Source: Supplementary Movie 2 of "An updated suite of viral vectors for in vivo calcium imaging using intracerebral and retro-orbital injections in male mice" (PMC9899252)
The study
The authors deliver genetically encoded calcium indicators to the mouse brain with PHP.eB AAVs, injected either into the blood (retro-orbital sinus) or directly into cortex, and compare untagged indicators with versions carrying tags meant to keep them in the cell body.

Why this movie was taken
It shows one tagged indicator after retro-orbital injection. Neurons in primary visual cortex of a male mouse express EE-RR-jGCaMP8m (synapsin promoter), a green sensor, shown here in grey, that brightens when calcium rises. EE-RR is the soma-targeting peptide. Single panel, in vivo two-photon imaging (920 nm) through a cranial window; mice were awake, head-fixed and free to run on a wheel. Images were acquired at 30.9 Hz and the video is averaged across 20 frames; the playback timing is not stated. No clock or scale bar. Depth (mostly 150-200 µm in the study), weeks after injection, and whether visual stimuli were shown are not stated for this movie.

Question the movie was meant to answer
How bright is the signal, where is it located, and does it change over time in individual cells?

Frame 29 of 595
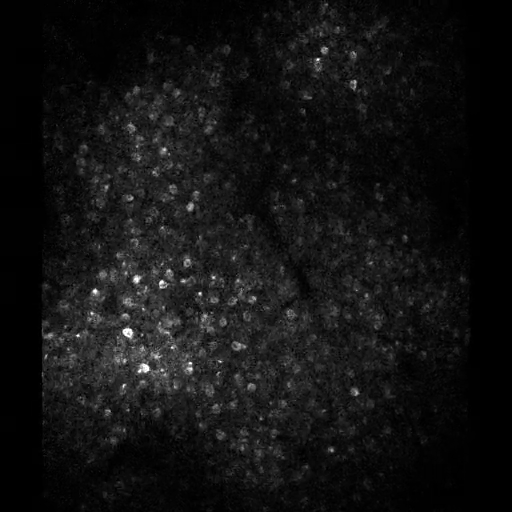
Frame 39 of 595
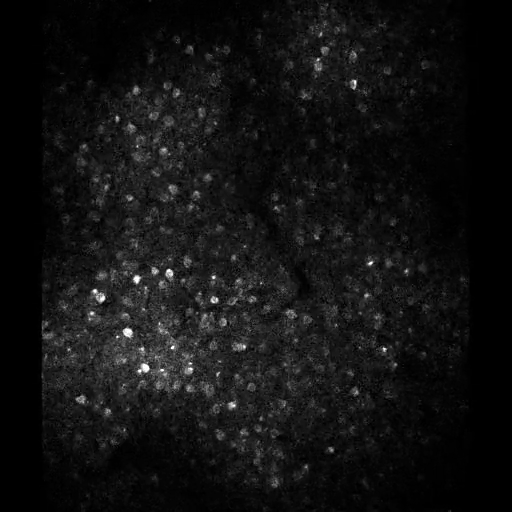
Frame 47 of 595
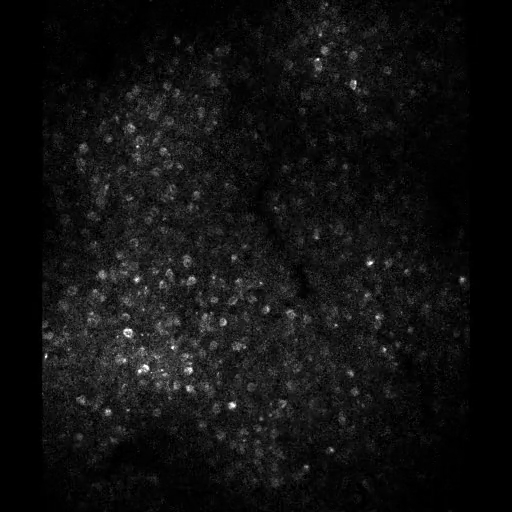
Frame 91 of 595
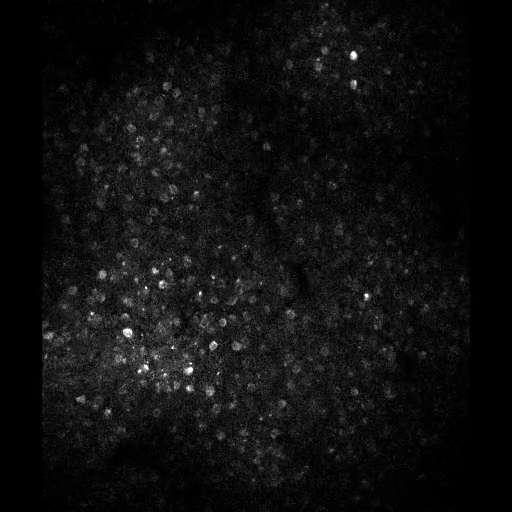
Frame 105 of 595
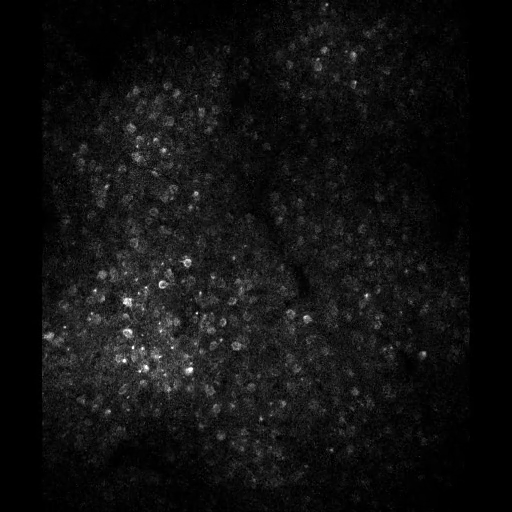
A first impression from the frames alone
The same small set of cells lights up in three separate joint events. Seen: the two compact bodies and the ringed soma brighten in the broad event (frames 29-39), again near 325-335 and again near 476. The elongated soma is strong in the first two events and moderate in the third. Between events, at 111, 204, 272 and 413 for example, they are weak or hard to find. Inference: this could be a recurring co-active ensemble with shared visual, running or arousal input. The main rival is that the tissue returns to the same depth each time, since two members are small and filled like the caps of somata. Established: recurring ensembles are known in visual cortex, so the interest lies in the repeat and in the unresolved cause.

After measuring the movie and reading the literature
Repeated co-firing fits a hidden visual stimulus schedule
A few mouse visual-cortex cells light up together three times, most likely because the same moving-stripe pattern was shown three times: the activity fits a regular cycle, and the order of its patterns matches the stimulus order drawn in the paper's own supplement, although no stimulus record comes with the movie.

Visual-cortex neurons answer preferred stimuli, so a set firing together three times may have been shown the same thing three times. That is my reading, but the movie carries no stimulus log, wheel trace or structural channel, so the cause is inferred.

The observation stands. Three of four named bodies peak together at frames 31-34, 327-329 and 475-477. The elongated soma joins clearly in two of three events and is brightest at 395. The group is wider: ten of 482 regions are active in events 2 and 3, where about one is expected, and all ten also in event 1. In nine of ten, the three events exceed all other lattice times; in three of ten, an off-lattice peak exceeds the weakest event.

Refocusing is a poor explanation for events 2 and 3: few cells dim, whereas stronger blur or shifts dim many. Mild blur would escape this count, and event 1 is less clean.

Timing points to a stimulus. The events sit at positions 0, 4 and 6 of a 74-frame lattice, a period also best among non-member cells. On that lattice those cells form three groups in the order 0-1-2-1-0-2-0-1, best of 280 groupings; moving the lattice six frames abolishes it. Movie 3, one of five others opened, gives the same period and best grouping, narrowly.

Some tests went against me. With period and phase free, this order ranks second of 280 in both movies and worse with six trials. A block-shuffle period test failed in the main movie. Five of the twelve strongest recurrences are off the lattice. An attempt to calibrate playback gave 67 frames per trial, not 74. Movies 1, 4, 5 and 7 are inconclusive.

The paper tips the balance. Its protocol had three gratings on an 11-second cycle, and Supplementary Figure S5 draws, twice, the order 0-1-2-1-0-2-0, matching seven of seven labels. It was compared after the main-movie grouping was computed. One sentence says examples are spontaneous unless stated otherwise; the legends do not say whether that covers the movies.

I put grating-evoked responses at about 88%. Of the first reader's three options, shared visual input is favoured; arousal may enlarge the first event but is untested. The biology is ordinary: the paper plots it for sister constructs, and grating ensembles in mouse V1 are published. What remains is a caution that Movies 2 and 3 probably show driven activity.

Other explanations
1. Return to the same depth. For: A and B are small and filled; no marker channel; mild blur escapes my count. Against: few cells dim in events 2 and 3, and three distinct patterns recur on a lattice in an order shown in the paper. As sole cause about 4%; a contribution in event 1 is not excluded.
2. Spontaneous recurring ensemble. For: 5 of 12 strong recurrences are off-lattice, and the free-lattice rank is 2, not 1, of 280. Against: period, three groups, match to the S5 order. About 5%.
3. Running or arousal as cause of the repeat. Against: three patterns at fixed intervals instead of one. About 2%. As amplifier of event 1 (50 ROIs at z>5 against 6 and 10) about 50%; untested, no wheel trace.
4. Codec or averaging artefact. A roughly 4-frame rhythm exists, far shorter than the events. Under 1%.

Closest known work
Nearest: PMC9899252 (source, opened), Fig. S5A: V1 cells respond again on each repeat of one of three gratings, in the same order. Differs: jGCaMP8s, intracerebral injection, another field.
PMC11015011 (opened, passages): ensembles in L2/3 V1 of awake, freely running mice, found without stimulus information, recur with repeated gratings and are orientation-selective; it adds inactivated cells.
PMC8376248 (opened, passages): spontaneous and grating-evoked ensembles tracked for weeks, one direction per mouse.
PMC7318612 (title and abstract only): z-motion correction with a marker channel, relevant to the depth rival.
Left as new: only that Movies 2 and 3 probably contain grating presentations the legends do not mention; no new biology.

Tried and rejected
Per-ROI circular shift: best fold 141 frames, beyond all surrogates, but this null destroys all synchrony, so it does not prove periodicity. Block-shuffle period test: failed in the main movie, probably because slow similarity in the first 125 frames inflates the null; passed in Movie 3 (0.898 against maximum 0.626); not passed in Movies 1, 4, 5, 7. Free-lattice partition test: 2 of 280 in main and Movie 3; Movie 1 1 of 280 but at 57 frames and barely (0.131 against 0.128), so not counted; Movie 4 16 of 280 at 75 frames; Movie 5 47 of 280; Movie 7 (shorter, six trials) 7 of 15. Playback calibration from the noise rhythm: if one rhythm cycle were one 20-frame average, 11 s would be about 67 frames, not 74; this did not support the timing and stays unresolved because the rhythm may come from the codec.

